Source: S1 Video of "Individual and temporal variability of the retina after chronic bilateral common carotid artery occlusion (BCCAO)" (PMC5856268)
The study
The authors place micro-coils around both common carotid arteries of adult male mice to reduce blood flow, or do sham surgery without coils, and follow the retina by in vivo imaging, electroretinography and tissue analysis.

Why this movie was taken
It follows mononuclear phagocytes in the same living, anaesthetised animals. MacGreen mice carry EGFP under the Csf1r promoter; EGFP signal (white) corresponds to myeloid cells. Images are fundus auto-fluorescence (488 nm, scanning laser ophthalmoscope, 30° lens, right eye, OD). Three panels, left to right: sham, BCCAO labelled "early affected", BCCAO labelled "late affected", one mouse each. Imaging was weekly, from before surgery to 6 weeks after; the movie is a series of about seven stills, with the time printed above. Red arrowheads are the authors' marks on phagocytes. A small scale bar seems to read 200 µm. Printed averaging settings (ART) differ between dates, so brightness may not be strictly comparable.

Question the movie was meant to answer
Do the distribution and appearance of EGFP-positive cells in the retina change over time after BCCAO or sham surgery, and do the animals differ?

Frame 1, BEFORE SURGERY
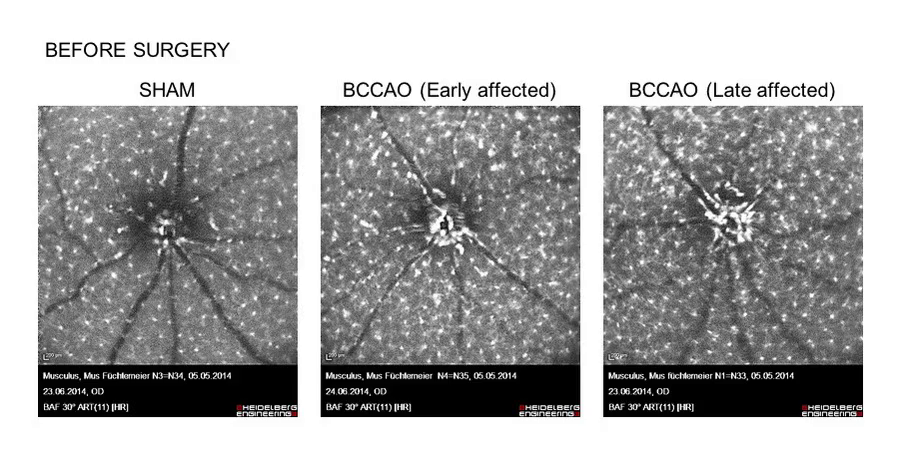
The retina's resident immune cells are at baseline here, before any reduction of carotid flow. Csf1r-driven EGFP marks myeloid cells: mostly microglia, but also perivascular macrophages and vitreous hyalocytes, and it cannot by itself separate residents from blood-derived monocytes. In healthy retina, ramified microglia hold spaced territories, sampling synapses and clearing debris. Retinal vessels, seen as dark spokes from the optic nerve head, feed the inner layers, while the choroid feeds the photoreceptors. Both beds are supplied through branches of the carotid system, so the coils should lower perfusion pressure to each, buffered by vertebral collaterals that probably vary between mice. The experiment asks whether chronic hypoperfusion makes these cells multiply, gather or change shape.

In all three mice, small EGFP-positive cells are scattered across the retina with gaps between neighbours, a few with short processes, as expected of surveying microglia. Larger, elongated cells crowd the optic nerve head and line the proximal vessels, probably perivascular macrophages or hyalocytes. The animals already differ: both mice destined for BCCAO have denser disc clusters and more bright, coarse cells than the sham, especially in the upper retina. Surgery cannot explain that; individual variation, focal depth or mild prior activation could, so each mouse is best compared with itself.

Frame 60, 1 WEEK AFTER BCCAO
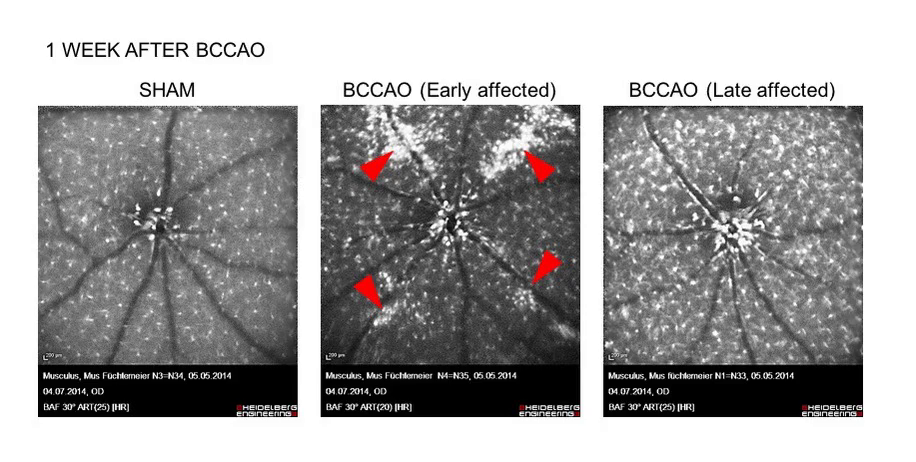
In the early affected mouse, phagocytes have massed at discrete sites within a week, which points to focal tissue injury rather than a uniform response to low flow. Two large aggregates now occupy the upper retina and smaller ones the lower retina, several beside major vessels. Inside them EGFP-positive cells are about twice as dense as before surgery, packed and rounded in place of the spaced baseline mosaic, so brighter reporter expression alone cannot explain them.

Probably perfusion failed in parts of the inner retina, and dying neurons released ATP and chemokines. Resident microglia could then converge, become amoeboid and divide, while blood monocytes enter; weekly stills cannot separate these sources. After branch retinal artery occlusion in mice, myeloid cells likewise gathered at the ischaemic site by day 7, apparently without CCR2-positive monocytes (PMC9334526). Cells between the aggregates look dimmer but are not sparser than before, and the background there is dimmer too. Detector scaling to the bright patches explains this better than wholesale migration, so division or recruitment must probably supply many of the extra cells.

The sham keeps its scattered cells, arguing against surgery or anaesthesia as the cause. The late affected mouse also keeps its dense baseline pattern without aggregates, perhaps because its collaterals compensate better. Its coarse baseline cells therefore did not predict early clustering.

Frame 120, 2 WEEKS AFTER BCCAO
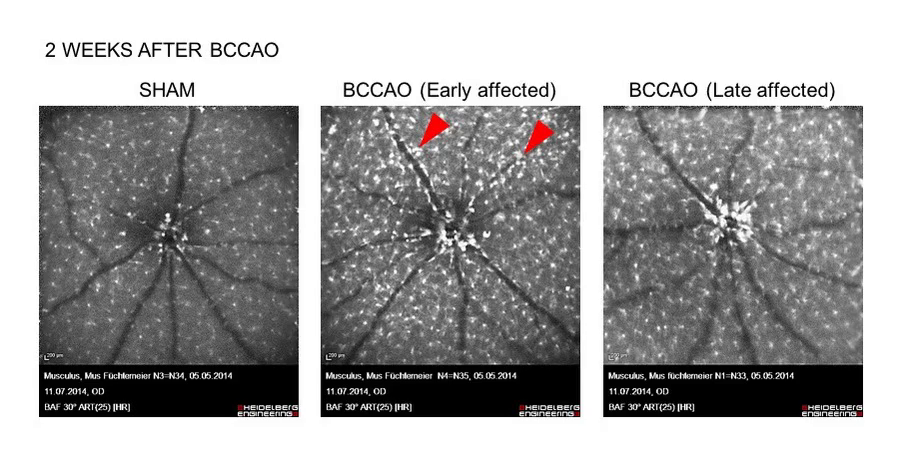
In the early affected mouse, the focal phagocyte response is resolving within a week even though the coils presumably remain in place. That fits a short-lived injury soon after surgery better than continuous recruitment. The packed aggregates have broken up: only loose groups of coarse, rounded EGFP-positive cells remain at the two upper sites, and the lower clusters are no longer distinct. Cells probably dispersed, died or left once debris was cleared, but weekly stills cannot tell which. Losing the clusters does not show that neurons recovered.

This retina has not returned to baseline. Bright, coarse cells are spread between the vessels, and others line the upper vessels in rows, perhaps as perivascular macrophages or cells entering or leaving. Cells between the former aggregates are bright again, as expected if detector scaling caused last week's dimness.

The sham keeps its sparse mosaic. The late affected mouse still forms no aggregates away from its dense disc cluster. Its retina in fact looks quieter than before surgery, with fewer coarse cells, especially in the upper half, and mostly small, spaced ones left. Mild prior activation may have subsided, but softer cell and vessel edges suggest a different focal plane, so this is weak evidence that compensation is holding.

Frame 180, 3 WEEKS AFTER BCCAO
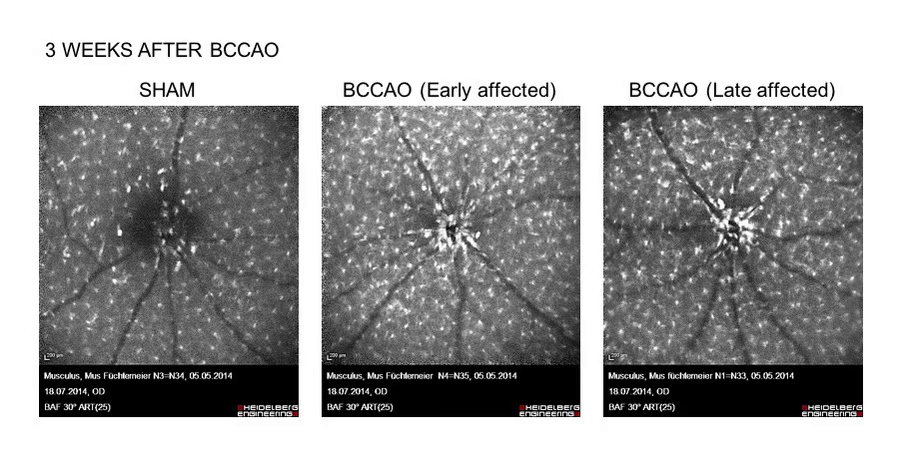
In the early affected mouse, the phagocyte response keeps settling toward its own pre-surgery state. The loose groups and vessel-side rows in the upper retina have given way to smaller EGFP-positive cells spaced about as regularly as before surgery, as if microglia were re-forming territories after the debris was cleared. Coarse cells are now no commoner than at baseline. Where the aggregates stood, cells remain roughly a third denser than before, a local trace of the injury. With flow presumably still reduced, this favours an early, limited injury over ongoing recruitment, at least so far.

The late affected mouse still forms no aggregates away from the disc. Coarse cells are commoner again than last week, but no commoner than before surgery, and elongated cells already lay along its proximal vessels then. This is a return toward its own baseline rather than evidence that compensation is weakening. The sham changes the same way: more large, bright cells show around the disc and in the upper retina than last week, but about as many as before surgery. A shifted focal plane bringing hyalocytes or perivascular macrophages in and out of view could explain both, and the high-resolution tag is missing this week, so fine cell shape is hard to compare.

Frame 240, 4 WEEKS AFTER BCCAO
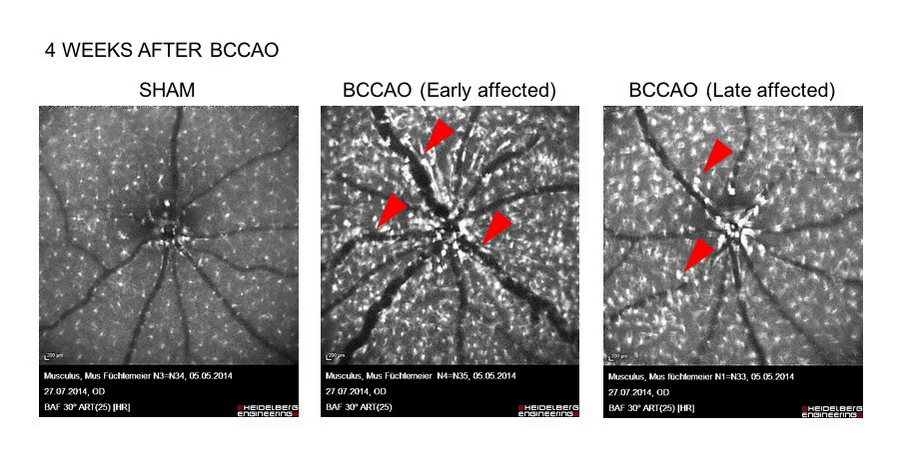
The early affected mouse is mounting a second, much wider phagocyte response, which a single, limited early injury does not explain. Coarse EGFP-positive cells have come to crowd its whole retina, about five times commoner than at the last imaging nine days earlier by the printed dates. That session also lacked the high-resolution tag in this mouse, so resolution does not explain the change. In the upper retina many cells are elongated and lie in radial rows, beside vessels but also in the space between them. The pattern fits microglia aligned along ganglion cell axons, perhaps clearing degenerating fibres, with perivascular cells alongside the vessels.

Its major vessels have roughly doubled in width, darkened and become uneven in calibre, while thinner vessels between them changed less and the sham's did not widen. Veins dilate in human ocular ischaemia, and both arteries and veins widen in rats within days of carotid occlusion (PMC7316776), so collateral supply may be failing here. Focus alone would not spare neighbouring vessels.

The late affected mouse shows its first suggestive response away from the disc: plump, rounded cells gather beside the upper vessel and in patches on the same side of the disc, while the opposite side stays sparser. Coarse cells are no commoner overall than before surgery, so this is a local regrouping that may mean regional loss of compensation.

The sham is back to small, spaced cells, so its coarser look last week was probably focus or resolution.

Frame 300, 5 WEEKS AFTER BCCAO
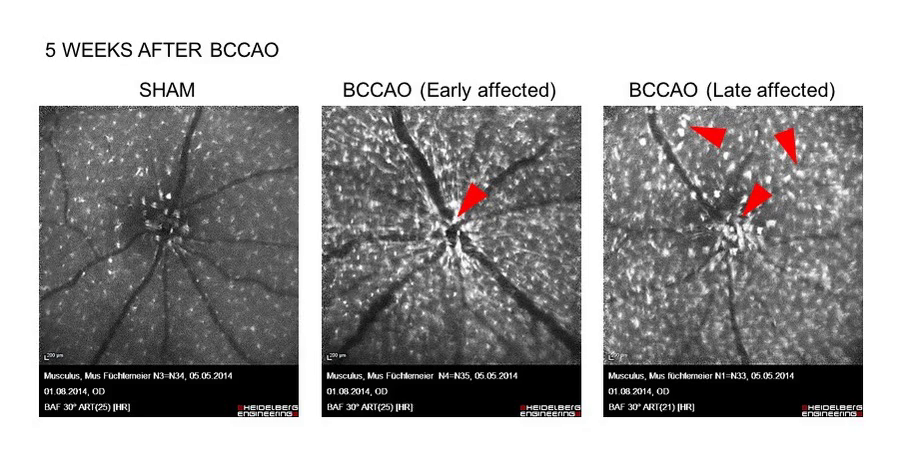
In the early affected mouse, the phagocyte response persists but now shows a different arrangement around the optic nerve head, five days after the last imaging by the printed dates. The rounded EGFP-positive bodies at the disc have given way to a dense collar of elongated cells, and finer radial streaks fan from it beside and between the vessels. That still favours microglia lying along converging ganglion cell axons over purely perivascular cells, and probably reflects clearance of degenerating fibres, though axons are not labelled. Farther out the alignment is no stronger than before and large cells are fewer than last time, though still about twice as common as before surgery; much of this image is smeared, so neither a real decline nor a change of depth can be excluded. Major vessels remain about twice their earlier width, so the dilation is lasting, but their smoother outlines make last week's uneven calibre less certain.

The late affected mouse's response is spreading: EGFP-positive cells are about a quarter denser than last week, and plump ones are scattered through the upper retina on both sides of the disc, weakening my idea of a strictly regional failure. Local activation, division or monocyte entry could each contribute. Several lower vessels have faded and cells look smeared, so a shifted focal plane may have brought superficial cells into view.

The sham keeps its small, spaced cells, with larger ones near the disc and a few in the upper retina, so time and repeated imaging alone do not explain these responses.

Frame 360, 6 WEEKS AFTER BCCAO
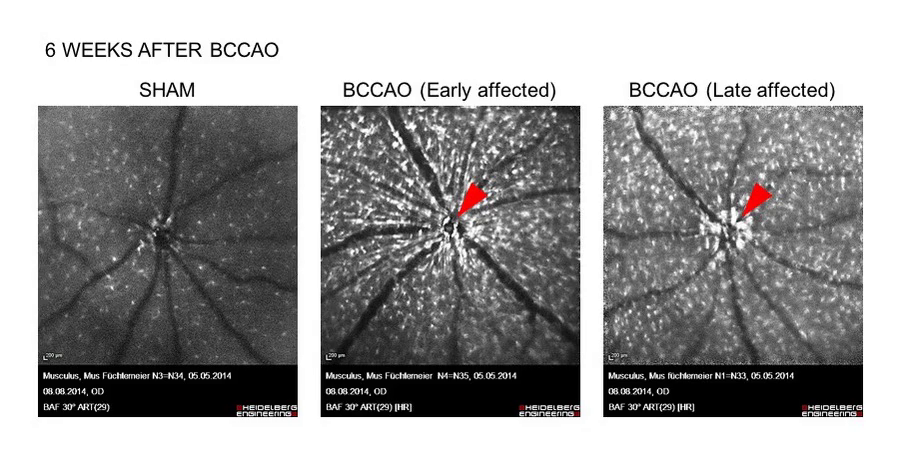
In the early affected mouse, the phagocyte response has become chronic and now follows the layout of the nerve fibre layer. Elongated EGFP-positive cells form dense rows converging on the disc from nearly every side, many in the spaces between vessels, which strengthens the case for microglia aligned with ganglion cell axons, probably clearing degenerating fibres; superficial capillaries could also guide them. Coarse clumps persist in the upper retina, and the major vessels remain wide. Distinct cells are visible again in the lower retina, so last week's apparent thinning was probably blur.

The late affected mouse has changed from large, plump, patchy cells to smaller, evenly spaced cells across a still crowded retina, while a compact cluster remains at the disc. Its microglia may be re-forming territories at high density, but a shifted focal plane could also hide the larger superficial cells. The early mouse's second wave warns against calling this recovery.

The sham keeps its sparse mosaic, though a dimmer, lower-resolution image makes a true decline uncertain.

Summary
Microglia normally tile the retina, sampling synapses and clearing debris, while perivascular macrophages and hyalocytes sit near vessels and the disc. Injury signals make such cells round up, gather, divide and be joined by monocytes. Here the sham kept a spaced mosaic of small EGFP-positive cells, with its few coarser cells most visible before surgery and at 3 weeks. In the early affected mouse, phagocytes massed into focal aggregates at 1 week, about twice baseline density within them, loosened into coarse cells and vessel-side rows by 2 weeks, and came close to the pre-surgery pattern at 3 weeks. At 4 weeks coarse cells crowded the whole retina, radial rows appeared in its upper part, and major vessels roughly doubled in width. By 6 weeks rows converged on the disc from nearly every side and the vessels were still wide. The late affected mouse began with a dense disc cluster and many coarse cells, which were fewer at 2 weeks and back near baseline at 3. Plump cells regrouped locally at 4 weeks; cells became denser across the retina at 5, and at 6 were smaller and evenly spaced but still crowded. Different collateral reserve could explain the different timing, but perfusion was not measured.

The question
Partly. EGFP-positive cells changed in distribution and appearance after BCCAO, and the two occluded mice differed in timing and pattern. The early mouse shows this most clearly: aggregates at 1 week, near-baseline at 3, then widespread and radially aligned cells at 4–6. The late mouse's clearest change is more cells at 5–6 weeks; its coarse cells never clearly exceeded their own baseline, so its course is less certain. The sham shows no sustained change, so time and repeated imaging alone are unlikely causes. However, there is one mouse per group, the animals differed before surgery, and focus, averaging and resolution varied enough to change how many coarse cells show even in the sham. The movie cannot establish cell origin, true cell number, neuronal loss or how common each course is.

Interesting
1. The early mouse's phagocytes responded in two waves, focal at 1 week and widespread from 4, with a near-baseline state between. This could mean acute focal ischaemia, then collateral failure or secondary degeneration. The sequence is fairly certain in this mouse; its cause is not. In mice with carotid microcoils, brain flow stays near half for two weeks and partly recovers by four (PMC4989493), so a late second wave need not mean falling flow. Weekly perfusion imaging and OCT, with fate-mapped microglia or labelled monocytes, would test it.

2. Elongated cells in the early mouse lie in radial rows between vessels, first in the upper retina at 4 weeks and nearly all round the disc by 6. After optic nerve injury, rod-shaped microglia align end to end along ganglion cell axons and take up debris (PMC8931466), arising mainly by local division (PMC4649910). The same may be happening here, though superficial capillaries could guide the cells. I am moderately confident of axonal alignment, less of clearance. Flat mounts stained for neurofilament, endothelium, Iba1 and CD68, with RBPMS counts, would tell.

3. Major vessels in the early mouse, but not consistently in the late one, widen about twofold from 4 weeks, while thinner vessels between them change less. This could be venous dilation under low flow, as in human ocular ischaemia; in rats both arteries and veins widen after carotid occlusion, but within days (PMC7316776), so the delay here is unexplained. I am confident of the widening, but not that these are veins. Fluorescein angiography and Doppler OCT, with calibre measured at fixed focus, would test it.

